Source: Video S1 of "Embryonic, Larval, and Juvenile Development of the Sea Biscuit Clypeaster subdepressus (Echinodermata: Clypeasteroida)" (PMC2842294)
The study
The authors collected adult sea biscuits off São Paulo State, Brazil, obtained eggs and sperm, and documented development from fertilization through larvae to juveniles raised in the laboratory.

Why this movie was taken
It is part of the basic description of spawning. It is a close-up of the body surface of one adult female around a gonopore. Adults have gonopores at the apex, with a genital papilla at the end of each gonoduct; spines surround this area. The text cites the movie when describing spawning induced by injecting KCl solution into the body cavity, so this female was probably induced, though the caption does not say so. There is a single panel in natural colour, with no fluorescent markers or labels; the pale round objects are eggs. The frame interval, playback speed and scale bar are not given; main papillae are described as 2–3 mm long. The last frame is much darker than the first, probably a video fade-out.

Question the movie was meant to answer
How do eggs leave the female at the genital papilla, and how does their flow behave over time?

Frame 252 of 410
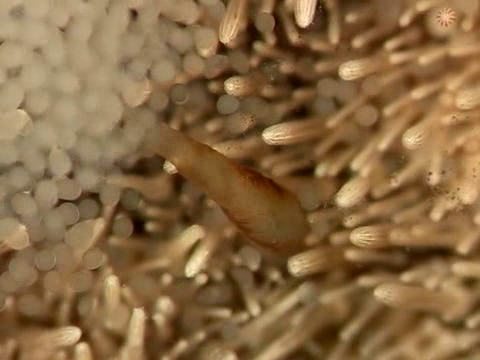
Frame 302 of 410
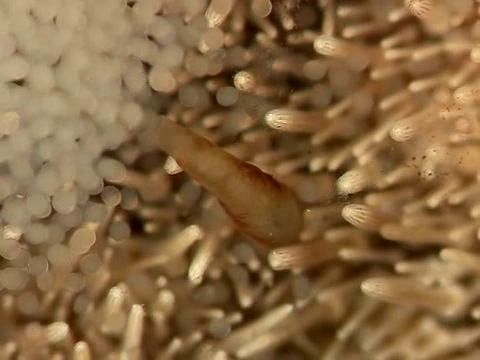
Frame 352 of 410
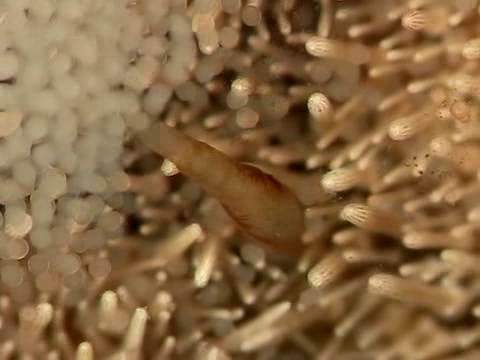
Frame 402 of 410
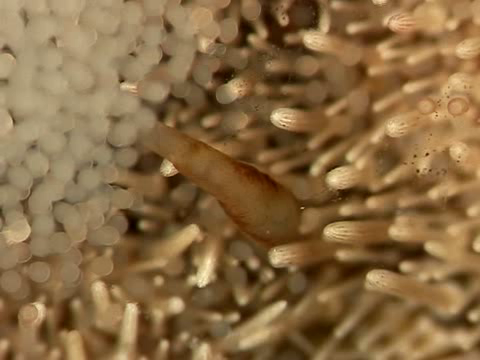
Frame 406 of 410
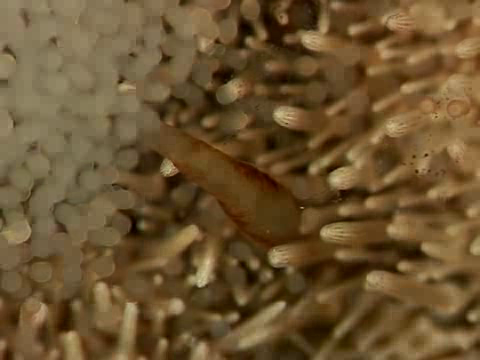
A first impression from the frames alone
Egg flow slows more at the papilla's base than midway along it, although the tube's outline stays fixed. Seen (by-eye estimates from the notes): early in this take eggs move at about a quarter of an egg diameter per frame near the base and about a third midway. Later they move at a little over a tenth near the base and about a quarter midway. The base has lost roughly half its speed and the mid-tube only about a quarter, so the ratio between them rises. Established: steady flow of a constant-density column through a rigid tube should keep that ratio fixed. Inference: either egg packing or fluid content changes along the tube, the hidden lumen changes shape without altering the outline, or the base eggs that can be seen are a slow layer against the wall. 'Flow halves' may therefore be true only of the base. Crowding at the base with eggs spread out downstream would be a dense-suspension effect within the papilla, a different cause from a weakening ovary alone.

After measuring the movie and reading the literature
Eggs seem to slow unevenly in a papilla
In one spawning female sea biscuit, eggs in the spawning tube slowed by about half everywhere, and seemed to slow a little more at the tube's base than midway, but a slight tilt of the tube could produce that difference.

Female sea biscuits release eggs through a soft papilla that is swollen at its base and narrows toward the tip. In the second take of this movie, eggs can be followed through the translucent wall. The first reader proposed that, as flow weakens, eggs slow much more at the base than midway, and suggested crowding at the base. The decisive test, a side view or depth measurement, cannot be made here, and there is one papilla in one measurable take.

What is seen is clear. Kymographs show curved egg tracks, and two estimators agree that flow slows everywhere: by 45-50% midway and 56-60% at the base. The apparent base-to-mid ratio falls at 3 of 3 positions across seven windows, clearly at two of them and unresolved at the deepest. Synthetic tracks, decimation and blur exclude a simple speed bias. The reader's direction is right, but the mid-tube lost half its speed, not a quarter. The papilla's width is steady at the base within about 3%, but the papilla moves toward its tip.

That movement matters because egg speed changes steeply along the tube. Rigid drift reduces the effect to about 16-18% and leaves it significant at 2 of 3 positions. If a bright speck near the base, which moves about 10 px rather than 6, is a true surface mark, the base has tilted by enough to shorten it about 10%, and the uneven slowing disappears at all 3. The speck could instead be a reflection, and other landmarks move nearly together. I therefore put a near-uniform slowdown with drift and tilt first, at about 45%.

Hidden depth is next. Egg spacing tightens midway, from 14 to 11 px, while the base hardly changes. Tilt does not explain this, and visible lanes then fail to conserve eggs, as expected if only part of a deep column is seen. One edge of the base also slows late relative to its centre, but the other does not. The same spacing result speaks against crowding at the base with dilution downstream, although spacing of overlapping eggs is only a proxy for density.

The source paper gives only a flux range and a still photograph. The nearest opened work concerns dense suspensions passing constrictions (PMC9985605). No speed profile inside an echinoid papilla was found in six searches. What is new is that profile and its halving, in one papilla; any cause for uneven slowing is untested.

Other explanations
1. Hidden depth: the visible eggs are a slow layer of a deep bulb, or the lumen changes depth, about 35%. For: axial spacing (autocorrelation first minimum) falls from 14 to 11 px midway but only 13.5 to 13 at the base, so visible flux per lane rises midway relative to the base about 1.5-fold (about 1.2-fold if tilt is fully corrected), which the full column could not do in near-steady flow; peak counts agree in direction. At 135 px the lower-edge/centre speed falls from 0.89 to 0.38 [0.35-0.64] late. Against: the upper edge at 135 px shows no change (0.79 to 0.82) and 150 px is unresolved; the late lower edge may be locking to static texture. Depth is untested.
2. Crowding at the base with eggs spread out downstream (reader's leading idea), about 10%. For: speed ratio and fixed areas alone would imply falling relative density midway (inference). Against: spacing changes the other way, though spacing of overlapping eggs is only a proxy for density.
3. Estimator bias, blur or aliasing, about 5%. Against: checks.
4. Unsteady storage between positions, about 5%. Against: transit takes roughly 10-20 frames, the slowdown about 180 (inference).

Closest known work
Nearest: PMC9985605 (opened, passages). Same: speed and density of a dense suspension in wide and narrow parts of a duct depend on flow rate; near-spherical particles keep or lose volume fraction through a constriction. Differs: engineered fibres in a syringe; here midway spacing tightens rather than dilutes.
PMC9803713 (opened, passages): clogging in tapered microchannels with decaying flow; rigid walls and clogs, whereas no clog was seen here.
PMC2842294 (opened, source): same papilla, flux range only.
Six searches of open titles and abstracts found no egg speeds inside an echinoid papilla. Left as new: only the measured speed profile and its slowdown by about half in one papilla; the uneven slowing is not established.

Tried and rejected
First take: drift-registered kymographs and coherence no better than the reverse control, so no speeds are claimed. Nearer the tip than 60 px: early coherence too low. Two speeds at one place: coherence spectra had a single fast peak in 4 of 4 cases examined (75 and 135 px, early and late); late at 135 px the peak was broad. Peak counts as absolute flux: early mid rates approach the sampling limit. Upper pigment patch at 85-125 px as landmark: unreliable. My earlier claim that sideways shear does not increase was dropped: the bootstrap is mixed, with one of two edges at 135 px slowing late and 150 px unresolved.

